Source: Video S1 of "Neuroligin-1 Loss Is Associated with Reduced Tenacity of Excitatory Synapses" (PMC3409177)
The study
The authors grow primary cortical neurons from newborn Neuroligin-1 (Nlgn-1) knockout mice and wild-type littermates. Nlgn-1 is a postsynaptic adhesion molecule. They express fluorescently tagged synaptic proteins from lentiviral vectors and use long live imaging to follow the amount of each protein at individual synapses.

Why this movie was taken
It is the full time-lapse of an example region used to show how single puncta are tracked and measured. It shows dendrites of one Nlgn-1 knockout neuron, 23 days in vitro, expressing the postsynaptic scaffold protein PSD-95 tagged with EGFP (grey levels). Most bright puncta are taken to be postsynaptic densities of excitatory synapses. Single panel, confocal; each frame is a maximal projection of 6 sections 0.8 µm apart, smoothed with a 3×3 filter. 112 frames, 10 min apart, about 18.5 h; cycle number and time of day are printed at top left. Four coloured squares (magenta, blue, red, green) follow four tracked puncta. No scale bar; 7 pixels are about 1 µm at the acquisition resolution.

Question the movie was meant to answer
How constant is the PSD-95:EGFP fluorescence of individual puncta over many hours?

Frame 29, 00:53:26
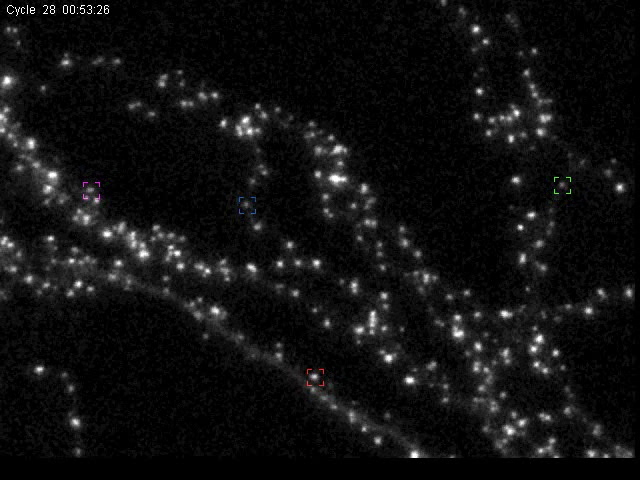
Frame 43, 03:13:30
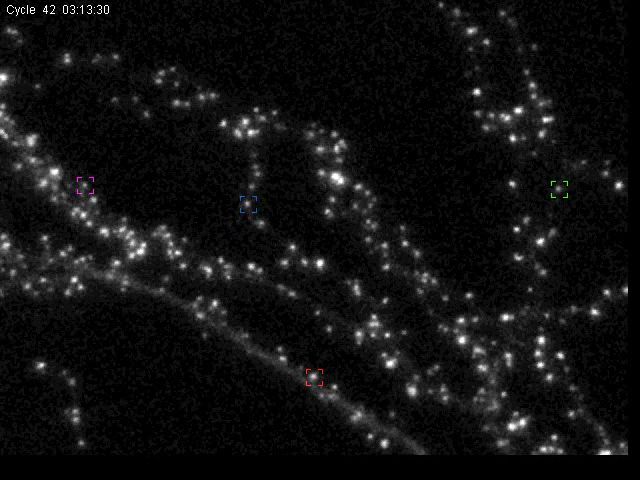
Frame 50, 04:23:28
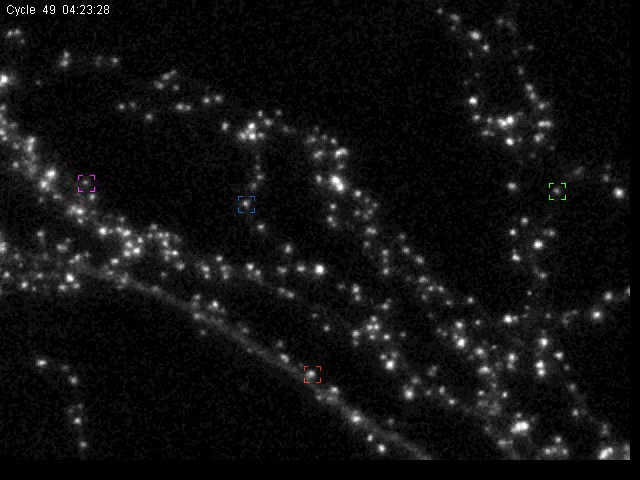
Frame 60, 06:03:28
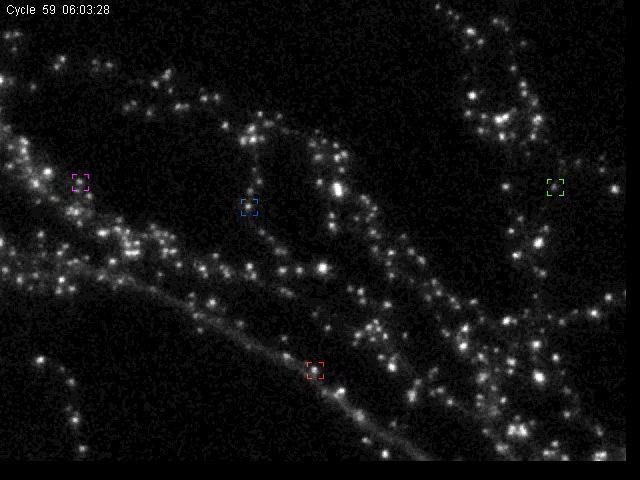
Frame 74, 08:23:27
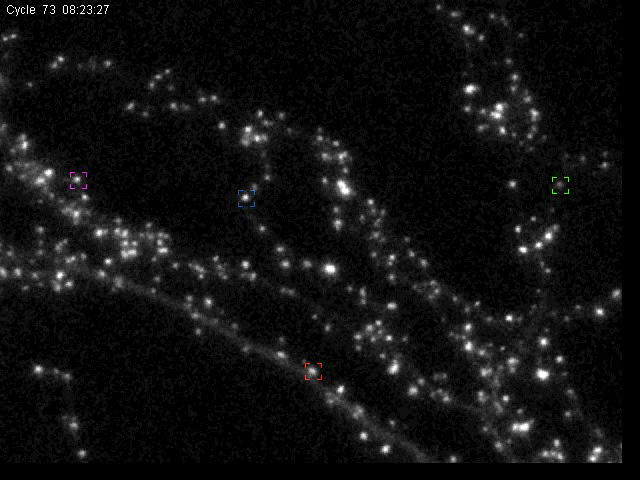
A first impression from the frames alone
Three successive bright sites on one branch all loosen into several dimmer puncta while sites on other branches condense. Frames: early on, this stretch carries a bright stacked cluster and two bright compact spots. The cluster becomes an open group of separate puncta. The next spot becomes multi-lobed by about frames 92 to 105, and the third, compact and bright at about frames 20 to 29, becomes a short dim string by about frames 86 to 96. Over the same hours the middle row, the thin right-hand branch and the lower-right row each acquire stronger, more condensed spots. The notes treat these as separate overlap events. Inference: dispersal may be a property of the whole branch segment, such as slow twisting or flattening of the dendrite that spreads spines in projection, spine elongation along the segment, or branch-wide scaffold loss.

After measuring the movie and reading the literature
Three bright synapse groups loosen, but separately
On one dendrite of a cultured mouse neuron, three neighbouring bright synapse-marker sites look looser by the end of the movie, but one is a set of lasting spots sliding apart, one is a late partial separation and one mainly fades, and no robust branch-wide change was found, although a weak one could be missed.

What cannot be tested comes first: there is no membrane fill, no raw stack and no second movie, so the cause of any loosening on this one branch is untested. Two of my branch-level tests also came out nominally positive.

The first reader saw three successive bright sites on the lower-middle dendrite loosen while sites elsewhere condensed. I followed them with a flow-based track that stays on them to the last frame. Overall brightness is steady and drift small.

Two of three sites visibly open and one mainly fades. In the cluster (A), six puncta can be linked one by one from the first eight frames to the end; a seventh is resolved from frame 45, by separation from the stack or by a true split. Its signal dips 14% and returns. Counts are stable by two criteria and fall from eight to six by a stricter one. The 'stack' is a passing alignment at about frames 16-32. The second site (B) keeps its signal; its core shows lobes from about frame 80, is nearly compact at 104 and open at 110. The third (C) loses 35% of its peak and 25% of its signal; its widening disappears in a smaller window. By one common rule, 13 of 95 bright spots loosen, and none is A, B or C.

Timing is mixed. Peak steps fall at frames 41, 80 and 78, so B and C nearly coincide; short-term changes in spread are uncorrelated, though slow spread in A and C correlates at 0.65. Elsewhere 14 of 95 spots brighten clearly, but peaks fall at 10 of 11 puncta in the middle row and 6 of 8 on the thin right branch, against 9 of 16 here. Neighbouring spots do not change alike; 33 of 95 local triads dim as much as these three and 40 widen as much.

Against my reading, seven branch puncta dim more than the rest (p=0.022), an effect that vanishes without two stem puncta. A wider band of 12 spots widens (p about 0.01), but it includes two middle-row spots, the three sites contribute little, and it was the best of some eleven segments. Strong coherent effects would have been seen; weak ones could be missed.

I therefore read these as three ordinary events: puncta shifting, lobes separating, one synapse shrinking. Spine motion is inference. The source paper rejected puncta that split or merged and traces four others here. Minerbi 2009 already mentions lateral movement, merging and splitting.

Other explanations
(1) Slow twist or flattening of the dendrite: about 9%. For: A keeps puncta and signal while they rearrange; wide-band widening p about 0.01; slow A-C Rg correlation 0.65. Against: B and C do not widen in a common window, short-term spread changes are uncorrelated, A re-opens about 40 frames before B. Untestable without a fill; remains open for A alone.
(2) Branch-wide scaffold loss: about 6%. For: 7-punctum dimming p=0.022, B-C flux-change correlation 0.46. Against: A and B totals end unchanged; dimming vanishes without two stem puncta.
(3) Focus or clipping as the whole cause: about 5%. For: peaks are clipped and A dips 14% mid-movie. Against: sharp puncta remain beside all sites and field percentiles are steady.
(4) Selecting early bright spots contributes: of 96 bright at frame 28, 67% had a lower peak by frame 105; time-reversed, 50% of 70, so it is not the whole of the forward tendency. Not counted in the percentages.

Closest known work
Nearest: PMC2693930 (Minerbi 2009; opened, passages). Same laboratory and marker; rat cortical neurons; states lateral movement, merging and splitting of PSD-95 puncta 'as previously described', and that bright puncta tended to dim as activity rose. What is left as new: only that these three sites in this movie do so; the branch-wide part is not established.
PMC3402441 (opened, passages): split, merged or vanished puncta rejected; cholinergic question.
PMC4658206 (opened, passages): a degree of coupling between nearby inhibitory and excitatory synapse remodelling in the same dendrites; sizes, not opening of clusters.
PMC11365941 (search opening only): stimulated multi-spine plasticity along dendritic segments.

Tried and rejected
Branch coherence by segment permutation, neighbour correlation, triads, step times and cross-correlation: no robust support. Nominal positives, dimming p=0.022 and wide-band widening p about 0.01, depend on branch definition, on stem or middle-row spots and on multiple testing. Injection shows low power for weak effects. A check failed on a missing module. A check flux values undefined, redone; undefined mean Rg values in a check discarded. Triads in a check mixed window types and were redone in a check. Searches in checks gave nothing closer.

